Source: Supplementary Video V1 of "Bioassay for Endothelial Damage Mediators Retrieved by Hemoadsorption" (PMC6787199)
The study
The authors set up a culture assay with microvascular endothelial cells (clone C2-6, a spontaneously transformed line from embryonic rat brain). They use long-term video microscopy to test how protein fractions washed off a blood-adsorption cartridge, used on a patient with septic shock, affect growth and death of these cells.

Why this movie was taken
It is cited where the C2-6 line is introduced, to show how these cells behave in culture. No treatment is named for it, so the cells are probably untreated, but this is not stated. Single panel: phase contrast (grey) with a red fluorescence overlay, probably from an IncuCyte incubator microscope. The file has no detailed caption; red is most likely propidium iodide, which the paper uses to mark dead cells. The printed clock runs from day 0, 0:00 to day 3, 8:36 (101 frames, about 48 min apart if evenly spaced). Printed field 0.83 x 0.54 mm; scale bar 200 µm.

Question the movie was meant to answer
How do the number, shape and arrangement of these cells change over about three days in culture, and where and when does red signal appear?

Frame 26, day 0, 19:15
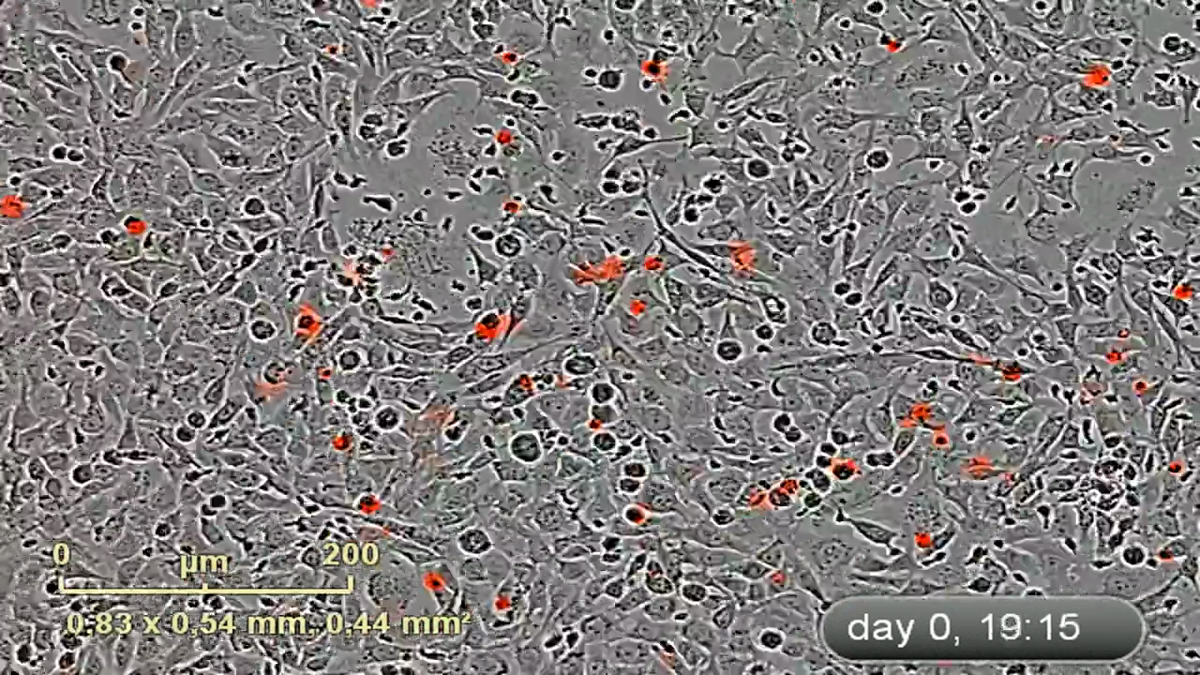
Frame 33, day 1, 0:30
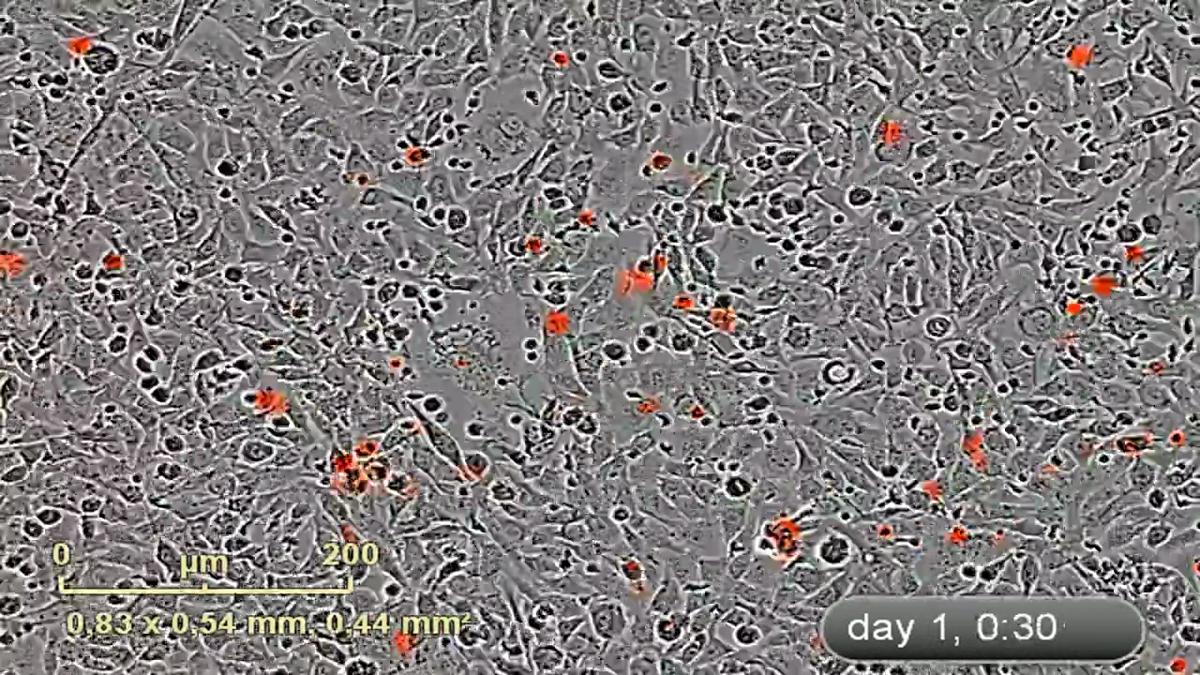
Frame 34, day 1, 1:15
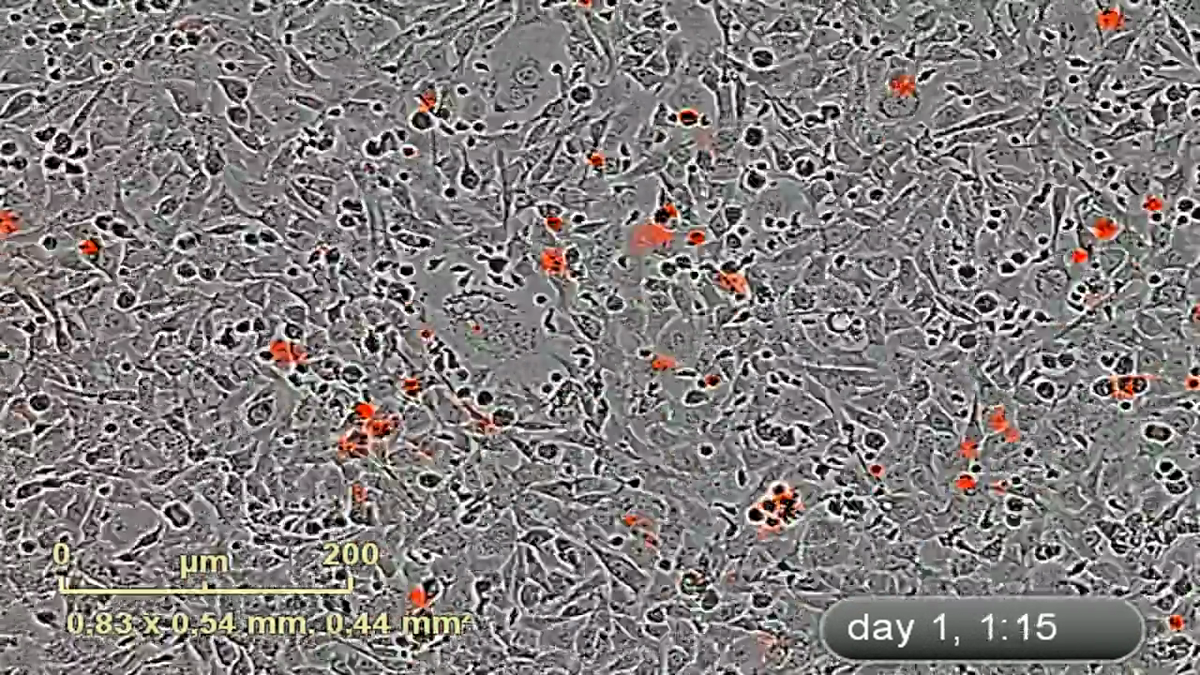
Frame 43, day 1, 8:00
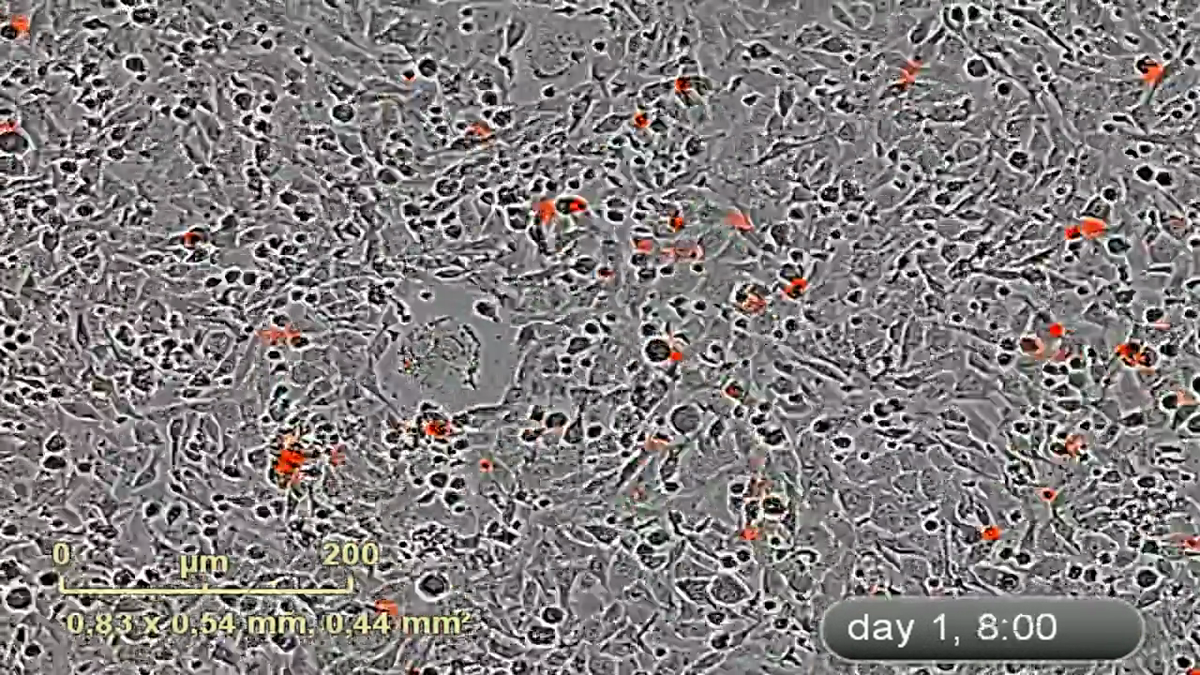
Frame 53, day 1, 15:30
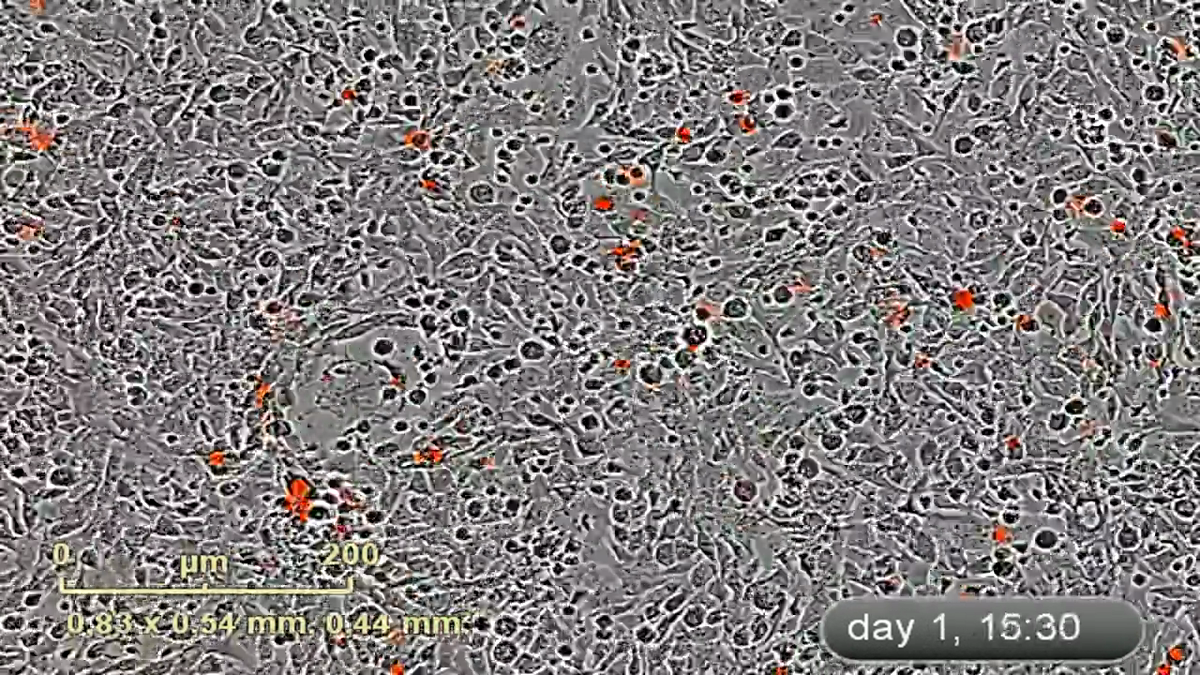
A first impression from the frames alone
Giant cell balls up in a near-confluent sheet, then reclaims a wide territory without visibly dividing. Seen: the flat cell at frame 35 is a bright-haloed ball at frame 38. Neighbours then occupy ground close around it. By frame 41 it is flat again, and by frame 43 it lies in a clear pale zone some 90 µm across as one cell. Reopening space in a packed sheet means neighbours were displaced or lie outside a thin lamella pushed under or between them. Established: mitotic rounding with failed cytokinesis yields a single larger, polyploid cell, while temporary adhesion loss gives the same outline. Inference: mitotic slippage or endoreplication in a transformed line, plus an ability to exclude smaller cells.

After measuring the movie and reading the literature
Giant cell rounds up, then respreads undivided
In a crowded sheet of rat brain endothelial-line cells, one giant cell pulled itself into a ball for about an hour or two, did not visibly split, and was back over a territory as large as before within about three hours; an uncompleted cell division is the likeliest cause, but it was not tested.

First, what could not be tested. The movie has no chromatin or spindle label, and granules hide the nuclei before rounding, so mitosis, failed division and polyploidy remain inferences. A hoped-for identity tag, a red particle, vanished at frame 39 and never stood out from random places. A control on 16 ordinary round cells showed that at 45 min per frame only about 3 were followed by an apparent pair, so failing to see daughters is weak evidence in itself.

What is seen is clear. One giant granular cell in a pale lamella pulled in at frame 37, was a bright-haloed ball about 36 µm across at 38 and a dimmer disc at 39, and was flat again as one granular body at 40. Its pale territory fell from about 2,040 to 290 µm², the sheet's background, and was back at 2,130 by frame 43, more than any random box, at three thresholds. Identity rests on position and size.

A second giant cell rounded at frame 55 and was a single flat cell by about 60-61, but its territory did not fully return. A third large ball, lower right, stayed round and was red by frame 92. So 2 of 3 large balls respread as one body, and full recovery was measured in 1.

An aborted mitosis is the best explanation, at about 65%. Rounding was fast, short and smooth and was followed at once by respreading without a death signal. The disc at 39 has partition lines, and at 62-70 a fixed Y-shaped line divides the centre into at least three compartments. This suggests several nuclei, though they may predate the rounding, or the lines may be cell borders. Temporary loss of adhesion (about 20%) and a missed or reversed division (about 12%) are not excluded.

The claimed ability to exclude smaller cells is not supported. The pale zone was there before, neighbours closed in only while the cell was round, and small cells later sat on or in it. Displacement was not measured.

The source paper uses the movie to illustrate a confluent, vessel-forming clone. All seven figures and the supplement give bulk values or other material and do not show this event. The nearest paper opened shows sarcoma cells becoming spherical, starting to divide and reverting to one multinucleate cell; spontaneous failures, multinucleate cells re-entering mitosis and giant multinucleated endothelial cells are also known. Only the setting is new. Interest is low.

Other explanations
1. Non-mitotic detachment or contraction, then respreading: about 20%. For: same outline, no DNA label, and a third large ball (lower right, seen round from about frame 73-77) stayed round and was red at 92, so not every large ball is mitotic. Against: smooth short rounding of single cells at different times, no general disturbance at 36-39.
2. Missed division with daughters side by side or refused: about 12%. For: Y-lines could be cell borders; the control shows divisions are often missed at 45 min. Against: one granular body at 40-45; lines do not cross the lamella.
3. A different cell settled there: about 3%. For: the red-particle tag fails at 39. Against: same place, same size, disc still present at 39, no second giant cell nearby.
4. Focus, drift or splice artefact: below 1%. Only this cell changes and neighbours are continuous by eye; automatic registration was unreliable.

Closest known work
Nearest: PMC2669054 (opened). Live video of myxofibrosarcoma lines: cells become spherical and almost float, the furrow starts then reverses, leaving one multinucleate cell. Same: rounding followed by one body. Differs: tumour line, 15 min frames, nuclei followed, start from mononuclear cells.
PMC6721694 (opened): spontaneous cytokinesis failure about 0.3-0.4% and rare slippage in control MGC-803 and MCF-7 cells.
PMC4891019 (opened): fibre-treated multinucleate cells enter multipolar mitosis, often followed by refusion. Closest for an already multinucleate cell.
PMC9957731 (opened): repeated multipolar endomitosis in giant carcinoma cells with H2B label.
PMC8835708 (opened): giant multinucleated endothelial cells, up to 8000 µm², in human aorta; altered mitosis or fusion proposed; no time-lapse in the passages read.
PMC13672370 (opened): slippage and nuclear instability; little overlap in the passages read.
PMC7614879 (abstract opening only): mitotic rounding and respreading.
Left as new: only the setting, one giant cell of a brain endothelial line recovering its territory in a near-confluent sheet.

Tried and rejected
Red particle as identity tag: failed (0 px at frame 39; no better than random discs); dropped as evidence. Division control: 16 ordinary bright balls, about 3 followed by an apparent pair by eye, so absence of daughters is weak evidence. Larger balls (frames 17, 31, 38 right) could not be tracked to daughters. Global registration: erratic in crowded frames. Nuclear count before rounding: unreadable through granules. Second giant cell: territory not fully recovered. Third large ball, lower right: stayed round and was red at frame 92; its history before about frame 73 was not linked. Neighbour displacement maps were not made.

